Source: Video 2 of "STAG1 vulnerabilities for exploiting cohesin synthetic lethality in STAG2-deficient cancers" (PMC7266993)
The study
Cohesin is the ring-shaped complex that holds sister chromatids together. In human somatic cells its fourth subunit is either STAG1 or STAG2. The authors use engineered human cell lines with or without STAG2 to test what happens when STAG1 is disturbed.

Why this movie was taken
It shows HCT 116 colon carcinoma cells, line STAG2-502c4 (STAG2 null mutation), clone 3. Both copies of the endogenous STAG1 gene carry an N-terminal GFP-AID degron tag, and the cells express the TIR1 E3 ligase component, so that auxin should direct the tagged STAG1 to the proteasome. Auxin is added (500 µM in the paper's degron experiments). A companion movie shows the same design in parental cells with normal STAG2. Left panel, red: DNA (SiR-DNA). Middle, green: GFP, reporting tagged STAG1. Right, grey: differential interference contrast. One frame every 15 min for 48 h; clock at top left (days:hours:minutes:seconds in the last frame). No scale bar is visible in the first and last frames.

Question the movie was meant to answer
After auxin addition, what happens over 48 h to the GFP signal, and to the division and condition of cells without STAG2?

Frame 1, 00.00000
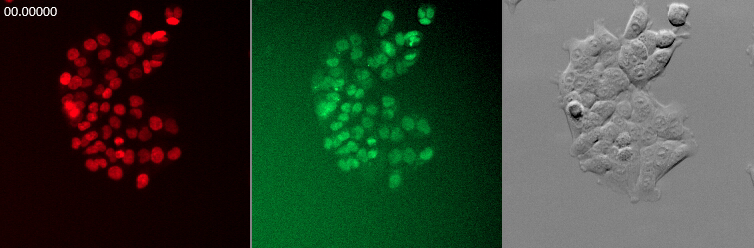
These HCT 116 cells depend on cohesin, a ring of SMC1, SMC3 and RAD21 with a STAG subunit docked on it, which holds sister chromatids together from S phase until separase cuts RAD21 at anaphase. That linkage lets sister kinetochores attach to opposite spindle poles and resist the pull until the checkpoint is satisfied; cohesin also folds interphase chromatin into loops. Somatic cells normally share the job between STAG1 and STAG2. Here STAG2 is gone, so every cohesin ring that needs a STAG subunit must use GFP-AID-tagged STAG1. Auxin should bridge the tag to TIR1, leading to ubiquitination and proteasomal destruction, and so test whether these cells can divide with neither paralogue.

At the start, STAG1 is still present: GFP fills nearly every nucleus, matching the DNA, as expected for chromatin-bound cohesin, above a diffuse background that is not nuclear protein. The colony looks healthy, a flat, cohesive epithelial island of several dozen cells with spread edges and mostly smooth, oval interphase nuclei. It is probably cycling, since two small, compact, bright nuclei lie close together in the lower colony, perhaps new daughters. A few rounded cells at its margins could be mitotic or dying; one frame cannot tell. STAG1 alone has evidently sustained growth so far.

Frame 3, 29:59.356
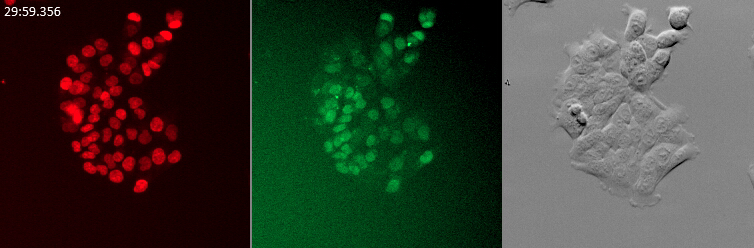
The auxin degron is taking hold. Within half an hour, the cells have begun losing STAG1, while their DNA stays bright and their nuclei intact. Loss is uneven: nuclei along the upper edge had faded markedly by 15 minutes, and several others, including some on the opposite flank, dimmed further by 30, while the crowded nuclei of the lower colony still hold clear GFP. Uniform bleaching would not easily give this patchwork; cells probably differ in TIR1 level, auxin uptake or starting STAG1. A few bright specks persist as nuclei fade, so they are probably autofluorescent debris or aggregates.

The two compact nuclei have expanded and dimmed as their cells flattened, supporting the guess that they were new daughters decondensing into G1. The rounded cell at the flank became two refractile bodies with separate DNA masses by 15 minutes, either division or fragmentation. The colony otherwise looks healthy, so no division defect is evident yet; cells still retaining STAG1 may keep enough cohesion.

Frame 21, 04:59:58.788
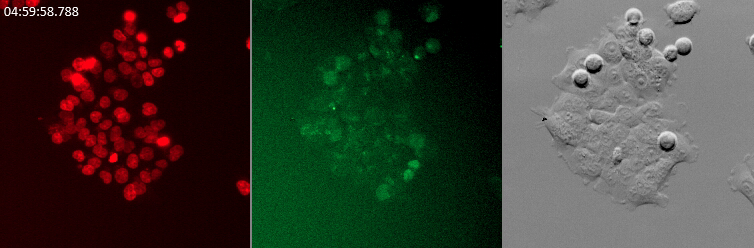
Most of these cells have now lost STAG1, and mitotic cells are beginning to pile up. Nuclear GFP halves by about 1.5 h and is down to roughly a quarter by 4 h, so the late-fading nuclei of the lower colony were slower, not resistant.

The first divisions after auxin still work. At the lower right edge a cell with already faint GFP rounds at 1:15 and splits at 1:45; its neighbour, the brightest GFP cell there, forms a plate by 2:00 and gives two GFP-bright daughters by 2:30. An upper-margin cell, round at 3:30, splits by 4:00. Cells caught late in the cycle probably still had enough STAG1 holding sisters together. The refractile pair on the left flank also flattened into two cells with intact nuclei, so that was division.

Then exit slows. About seven cells are now rounded with bright, condensed DNA. One on the left has stayed round since 3.5 h, and another on the right has held a compact, bar-like plate for an hour. Without either STAG, sisters probably lose cohesion, attachments lose tension, and the spindle checkpoint delays anaphase. A chance cluster of entries remains possible.

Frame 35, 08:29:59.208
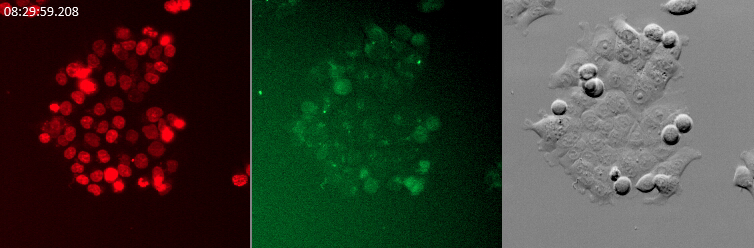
Cells without either STAG paralogue now appear stuck in mitosis. The left-side pair has stayed round, with bright condensed DNA, throughout these 3.5 h; by 8 h the lower one's surface turns lumpy, perhaps the first sign of death. The right-hand cell also never flattens, and its bar-like DNA plate becomes a broad, compact mass. That fits sisters separating early and scattering off the plate while the checkpoint blocks anaphase, though plate rotation could look similar.

A GFP-retaining cell at the lower edge is a useful contrast: it rounds by 7:15, has split by 7:30, and its GFP-positive daughters are flattening by 8:30. Residual STAG1 therefore probably still supports timely division.

New rounding cells join on the left, right and lower margins, making chance clustering less likely. Arrest is not universal: an upper-margin cell, round for about an hour, shows two parallel chromosome masses at 5:15 and flattens by about 6:15, while its rounded neighbour stays put. In the lower colony, a small cell crumbled into granular fragments, probably dying, but its cause is unclear.

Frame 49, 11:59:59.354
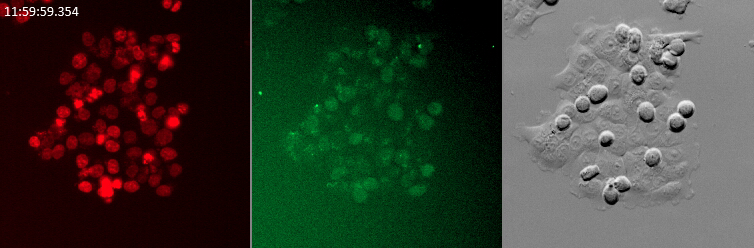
Cells lacking both STAG paralogues are now leaving prolonged mitosis without making normal daughters. On the left side, at least one cell of the arrested pair turns lumpy and flattens between about 10:15 and 11:30, where dim, granular clusters of DNA replace the bright condensed mass. A lower-right cell, round by 9:45, likewise spreads by 11:30 around scattered, lobed DNA. Separated sisters cannot be sorted by the spindle, so when mitosis ends, by slippage or a failed anaphase, nuclear envelopes probably re-form around scattered chromosome groups, giving fragmented nuclei. The lumpiness I read as possible death may thus have been blebbing before exit.

Other cells remain blocked: the right-hand pair is still round after 3.5 more hours. New entries outpace exits, and roughly 15 rounded cells now include several in the colony's interior, many with irregular DNA. A pitted, blebbing cell at the upper right may be exiting or dying. Nuclear GFP remains faint, without convincing recovery.

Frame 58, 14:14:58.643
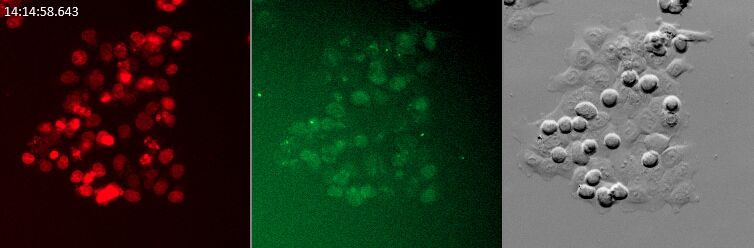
Cells without either STAG paralogue are cycling into mitosis faster than they can leave it, and those that leave do so without a clean division. A left-centre nucleus shows thread-like condensed chromatin at 13:30, and by 14:00 a rounded cell with a bright DNA mass occupies that place. Near the lower right, a pale nucleus becomes scattered condensed specks by 14:15. Entry into mitosis therefore still works; the fault lies later, as expected if sister linkage fails.

Exit is slow and abnormal. The upper-margin pair turns lumpy by 12:30 and flattens by about 13:00. The lower cell of the right-hand pair, round since 4:00, becomes pitted by 12:30 after some 8.5 h, then its DNA dims into an uneven, lobed cluster, probably nuclear envelopes re-forming around missegregated chromosomes. Its neighbour stays round. About 16 rounded cells remain.

At the far left, a cell with a dim, flower-like nucleus stays spread; it has been flat since about 1 h, so its odd nucleus need not come from a failed mitosis. The upper-right granular clump may be dying. GFP stays faint.

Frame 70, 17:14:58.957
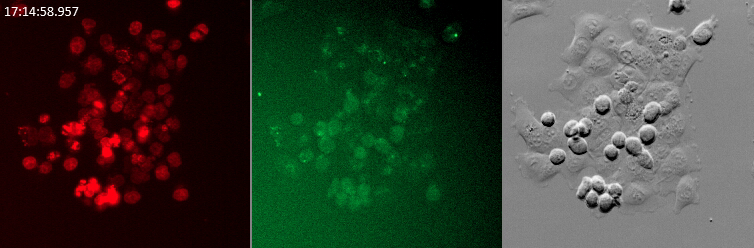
Cells without either STAG paralogue keep entering mitosis, with about 18 rounded now, including a tightening group of about seven at the lower margin. Those that exit mostly do so with disordered chromosomes. The remaining right-hand cell, which had rounded beside its neighbour at about 8 h, ends roughly 8 h of arrest: its DNA spreads into an irregular, lobed mass by 16:15 and dims as the cell flattens. That fits slippage, probably because slow cyclin B loss eventually overcomes a checkpoint that is still active.

Delay varies. A lower-right cell shows scattered condensed DNA at 15:15, a compact mass at 15:45, elongation by 16:15 and two weaker, uneven masses by 16:45. It may have attempted anaphase, perhaps with residual cohesion too dim to detect.

At the upper right, a cell rounded by 14:45 re-spreads around bilobed DNA, probably without completing cytokinesis. The nearby granular clump also flattens by 16:15, so it was more likely blebbing through exit than dying. GFP shows no recovery.

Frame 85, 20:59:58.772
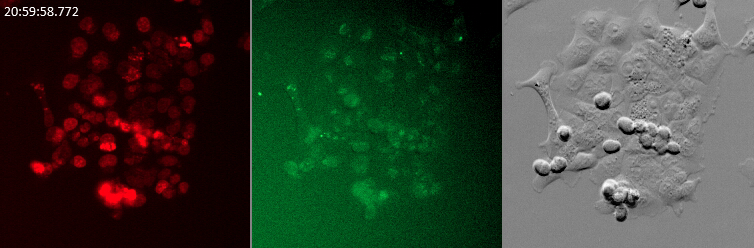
The colony is now split by how well its cells can hold sister chromatids together. At the lower right edge, two neighbouring cells are flat at 19:00 and hold compact DNA plates by 19:30; one separates its chromosomes by 19:45, the other by 20:00, and by 20:30 they have flattened around their daughter nuclei. They sit where GFP-retaining cells divided earlier. When rounded, one is clearly brighter in GFP than the arrested cells and the other only at the top of their range, so residual STAG1 may rescue them. My blanket description of faint GFP missed this small subgroup.

Central cells fare differently. One forms a plate by 18:30 that is ragged at 19:45 and ring-like or gapped by 20:30, and it is still round at 21:00. Its neighbour's plate spreads into an irregular line, consistent with sisters losing cohesion under spindle pull.

The left-centre group blebs at 18:00, then flattens around small, uneven nuclei. The flower-nucleus cell stretches, its DNA fragments strung along it: damaged but alive. About 17 cells remain rounded, and neighbouring interior cells look increasingly vacuolated, possibly from stress.

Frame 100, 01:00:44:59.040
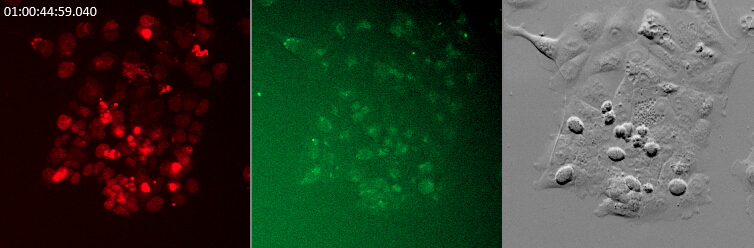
The cells without either STAG paralogue are now leaving arrest in numbers, some into fragmented nuclei and others probably into death. The lower cluster, still round with condensed DNA at 22:15, turns lumpy by 23:00 and flattens by 24:45 around many small, dim nuclei. Slippage and re-forming envelopes around scattered chromosomes explain this best. In the upper centre, a rounded cell elongates at 21:30, then blebs and shrinks as its DNA breaks into compact specks; several central neighbours follow, as in apoptosis after failed mitosis. Rounded cells drop to about ten, so exits and losses now outpace entries.

The central cell with the gapped plate stays round, its DNA more scattered after over 6 h.

Two lower-left neighbours, however, divide within about an hour each. One condenses by 21:30, holds a tight plate at 21:45 and splits at 22:30; the next rounds at 22:45 and splits at 23:00, leaving a row of small, even nuclei. Some cohesin probably remains, though their GFP when rounded is only slightly above that of arrested cells. A rounded lower-right cell at 24:45 does keep brighter GFP; whether it divides will test the residual-STAG1 idea.

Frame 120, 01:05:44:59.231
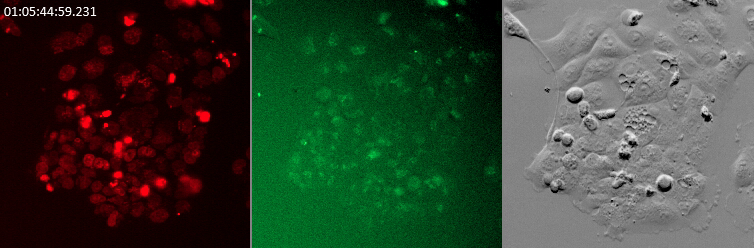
The cells lacking both STAG paralogues are moving from mitotic arrest into its aftermath, either aneuploid survival or death. Smooth, rounded cells fall to two, with two or three others lumpy or two-lobed. The gapped-plate central cell finally leaves after roughly 10 to 11 h: it is round with condensed DNA at 29:00, but flat over dim, lobed nuclei by 29:45, which fits slippage. The lower cluster has spread into a sheet with many small nuclei, so its exit was survivable for at least 5 h.

Others probably die. A right-margin cell turns granular around fragmented DNA by 26:30, then shrinks onto one dense mass; the central fragments also stay compact, as in apoptosis. In the lower centre, DNA condenses into a bright bar by 28:30 without clear rounding, and the cell crumbles by 29:30. Large vacuoles persist in interior cells.

The GFP-brighter lower-right cell has not divided in 5 h, weakening my residual-STAG1 reading; its greater thickness when rounded could explain the brightness. Entry continues: a left-side nucleus looks clumped at 26:30 and is condensed by 27:15. Nuclear GFP shows no convincing recovery.

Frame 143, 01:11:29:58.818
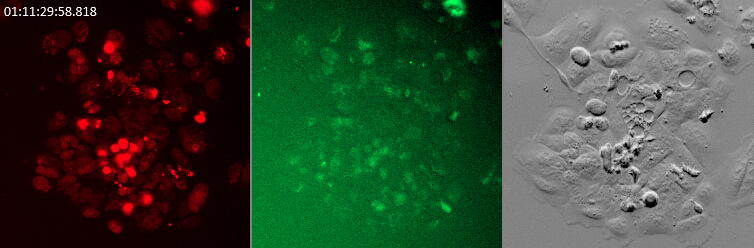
Death among the failed cells is now the clearest change. In the lower-central colony, three or so dense DNA masses at 29:45 become about ten smooth, compact ones by 35:30, where the cells have shrunk into crumbled, refractile bodies rather than smooth mitotic spheres. This fits apoptosis of cells lacking both STAG paralogues, though the living sheet may also be sweeping older corpses together. A lower-right cell contracts into a ruffled strand with scattered DNA fragments from about 32:15.

Only about three smooth, rounded cells remain. One is new: an upper-left flat cell lifts at 31:15 and is round by 31:45 with brighter, clumped DNA, so mitotic entry has not quite stopped. One on the left holds condensed DNA through 33:30, then shows separate, closely spaced masses by 34:45 that dim by 35:30: a poor anaphase or slippage. The lower-right cell is still round after about 11 h, further weakening the residual-STAG1 rescue idea for it.

Survivors persist as flat cells with mottled or strewn nuclei, and central vacuoles appear larger, perhaps fusing. The brightest GFP patches mark shrunken or out-of-focus bodies, so autofluorescence is likelier than STAG1 recovery.

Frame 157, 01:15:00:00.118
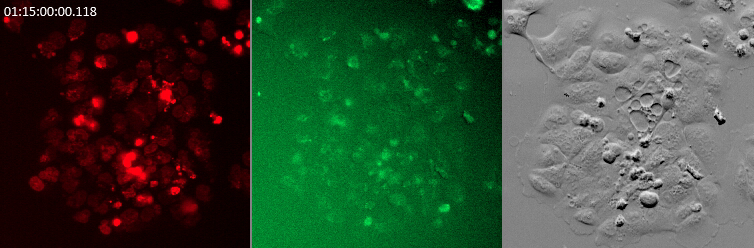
The colony lacking both STAG paralogues has almost stopped producing mitotic cells and now consists of failed-division survivors and corpses. The left-middle cell finishes flattening by 36:00 around dim, uneven nuclei. The upper-left cell stays round until about 37:15, its DNA already dim, pinches into two lobes with a DNA mass in each at 37:30, and is flat around paired nuclei by 38:30. Attempted cleavage fits, and so does slippage: HCT 116 cells escaping a drug-induced arrest also go through a cytokinesis-like shape change [PMC5081682]. Only the lower-right cell remains clearly rounded, now broader and more oval after about 14.5 h, its DNA spreading from a compact mass into a wider, weaker band from about 37 h.

I see no convincing new entry, so the fall in rounded cells reflects fewer entries as well as exits. Survivors probably stall in interphase; HCT 116 cells carry functional p53, which often blocks cycling after prolonged mitosis.

Death continues: beside the vacuoles, one cell's clustered DNA collapses from 36:00 into a dense core with ragged fragments. The lower-central corpses merge into fewer masses, perhaps through clumping, detachment or engulfment by neighbours. Large vacuoles persist among living cells. The brighter GFP spots mostly match condensed bodies, not recovering STAG1.

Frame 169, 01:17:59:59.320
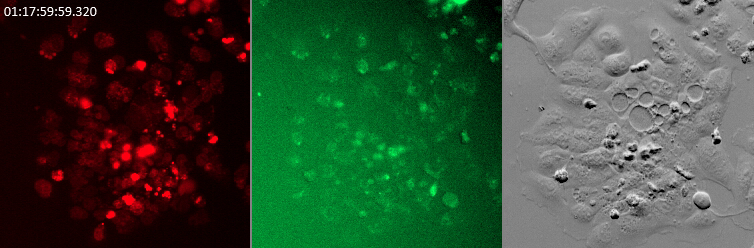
Death now reaches a flat survivor as well as the long-arrested cell. The lower-right cell stays smooth and round until about 40:30, then looks shrunken and crumbled by 41:00 to 41:30. After roughly 16 h rounded it seems to die without dividing or flattening, so residual STAG1 did not rescue this cell. Its DNA is already broader and weaker than a condensed plate before the end, so it may have begun to slip just before death. At the lower-left margin, a flat cell contracts by 40:00, is round by 40:30 and becomes a lumpy body with dense, broken DNA by 42:00. It shows no mitotic plate, so this is probably apoptosis from interphase, perhaps triggered by aneuploidy or DNA damage.

Another lower-right cell retracts by 41:30, trailing a long process, and is a smooth sphere by 42:00. Its DNA is not clearly condensed, so late mitotic entry or detachment is possible; thickness could explain its diffuse GFP.

The lower-central corpses separate again into distinct masses, so clumping fits better than engulfment. Vacuoles persist, the central one now larger and rounder, and GFP shows no convincing nuclear recovery.

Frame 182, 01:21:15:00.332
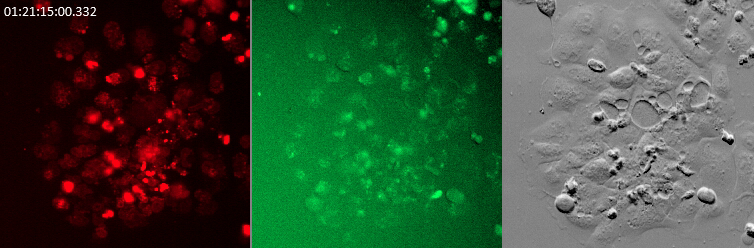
Flat survivors keep failing individually, but at least one can still enter mitosis. In the upper-left colony, a flat cell's mottled nucleus condenses between about 43:00 and 44:15, and the cell ends as a narrow, refractile body. With no plate or anaphase visible, apoptosis from interphase fits better than mitosis.

A neighbour of the lower-left corpse behaves differently. It lifts at 44:15 as its large, pale nucleus breaks into bright, condensed clumps, is a smooth sphere by 44:30, and gathers much of its DNA into a ragged bar by 45:00. That sequence is mitotic entry, some two days after STAG1 began to fall, with poor alignment. The lower-right sphere has now stayed round for over 3 h with dim DNA and is indented by 45:15; that argues against mitotic entry and for loss of adhesion.

The living sheet still moves: one dense corpse shifts from the left-centre to beside the vacuoles around 43:30 to 44:15, probably carried by its neighbours. The vacuoles change shape but persist. Nuclear GFP remains faint, so renewed STAG1 is not rescuing survivors, whose damage probably outlasts the failed mitosis itself.

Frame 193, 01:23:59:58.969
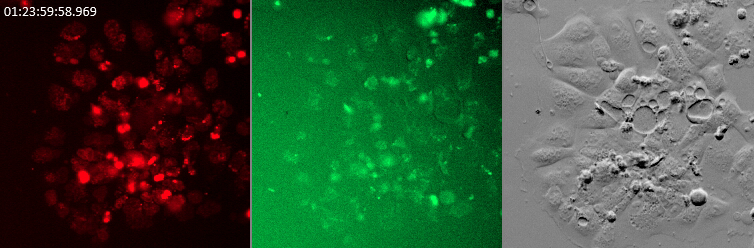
By 48 h the cells lacking both STAG paralogues have become a lasting mix of damaged survivors and corpses, but division has not stopped altogether. The lower-left sphere stays smooth until about 46:15; at 46:30 it pinches into two bodies while its DNA stretches into two condensed masses joined by a strand, and by 46:45 to 47:15 two flattening cells or lobes each hold a nucleus. After about two hours in mitosis this is a late anaphase, probably with bridged or lagging chromatin, rather than apoptotic break-up. Its GFP is unremarkable, so either a little STAG1 suffices or the checkpoint gave way. The lower-right sphere rounds up again but stays unresolved after 6 h, its DNA still dim, which fits lost adhesion better than mitosis.

The dead cells' dense DNA masses draw into a tighter band, probably pushed together by the moving living sheet. Flat survivors persist around the upper and left margins with large or mottled nuclei, and the vacuoles remain.

Nuclear GFP shows no convincing recovery; the brightest patches sit on clumped bodies. Without STAG2, losing most STAG1 has therefore blocked most normal mitosis. The survivors' rare division may reflect a p53-type interphase arrest, which this movie cannot test; in this cell model, dependence on STAG1 did not itself require p53 [PMC5531830].

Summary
Cohesin holds sister chromatids together until anaphase, so the spindle can pull them to opposite poles under tension. With STAG2 absent, these cells rely on tagged STAG1. At 0 h, STAG1 filled nearly every nucleus. It faded unevenly within 30 min, halved by about 1.5 h and fell to roughly a quarter by 4 h, leaving a faint residue that may be partly autofluorescence. Early divisions still succeeded, in GFP-bright cells and in at least one already faint cell (1:45, 2:30, 4:00, 5:15 and 7:30). From about 4–5 h, cells entered mitosis but mostly could not leave: about 15 were rounded at 12 h and 18 at 17 h, with followed arrests lasting about 7 to 13 h and one cell rounded for 16 h. The probable cause is cohesion loss that keeps the spindle checkpoint active; neither was measured. From 10 h, many cells flattened around lobed or scattered nuclei, as slippage or failed anaphase would produce. A minority still divided: two at the lower right edge by 20 h, two at the lower left by 23 h, and one, with a chromatin bridge, at 46:30. Mitotic cells then dwindled, from about ten rounded at 25 h to one by 39 h, while dense, crumbled corpses accumulated. By 48 h, flat, abnormal survivors and corpses remained.

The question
After auxin, STAG1-GFP falls within hours without convincing nuclear recovery (0, 12 and 48 h); late bright patches mostly mark clumped or rounded bodies against a rising background. Cells without STAG2 enter mitosis but mostly arrest, exit abnormally or die (12 and 21 h), and the colony ends with few divisions and many corpses (39 and 48 h).

The companion movie supplies the control. Parental cells with STAG2 lose STAG1-GFP just as fast after auxin, yet divide within about 30–45 min of rounding and grow into a confluent sheet. Auxin, imaging and STAG1 loss alone therefore do not explain the failure; it depends on lacking both paralogues, allowing for clone differences. This agrees with siRNA work in the same cell model, where STAG1 loss prolonged mitosis and gave single chromatids, misshapen nuclei and apoptosis only without STAG2 [PMC5531830]. Here the mechanism is answered only partly: sister chromatids are not resolved, and residual STAG1 cannot be excluded.

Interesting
1. Some cells divided promptly while neighbours arrested for many hours. Residual STAG1 is one explanation: the early GFP-bright cells divided, and later dividers were at or slightly above the top of the GFP range of cells arrested at the time. Confidence is low, because the ranges overlap across the movie, a faint cell divided at 1:45, and one fairly bright rounded cell died undivided. Cells that were already late in the cycle when STAG1 fell are another explanation for the first hours. Titrating auxin while measuring GFP and mitotic duration per cell would test for a threshold.

2. Failed mitosis had divergent outcomes: prolonged arrest and death, or exit into flat cells, some dying many hours later without visible mitosis and at least one flat cell re-entering mitosis at 44 h. Survivors' nuclei also look larger, possibly polyploid. I am fairly sure fates differ, but unsure why. Lineage tracking with cyclin B, p21 and caspase reporters, DNA-content measurement and TP53 knockout would separate slippage, p53 arrest and apoptosis.

3. Interior cells looked vacuolated by 21 h, and large, persistent vacuoles stood among living cells by 39 h; the confluent parental sheet shows none as large. They could be swollen endosomes, engulfment vacuoles or fluid-filled spaces between cells. Their presence is clear; their identity is not. Membrane and LAMP1 labelling and dextran uptake would help.

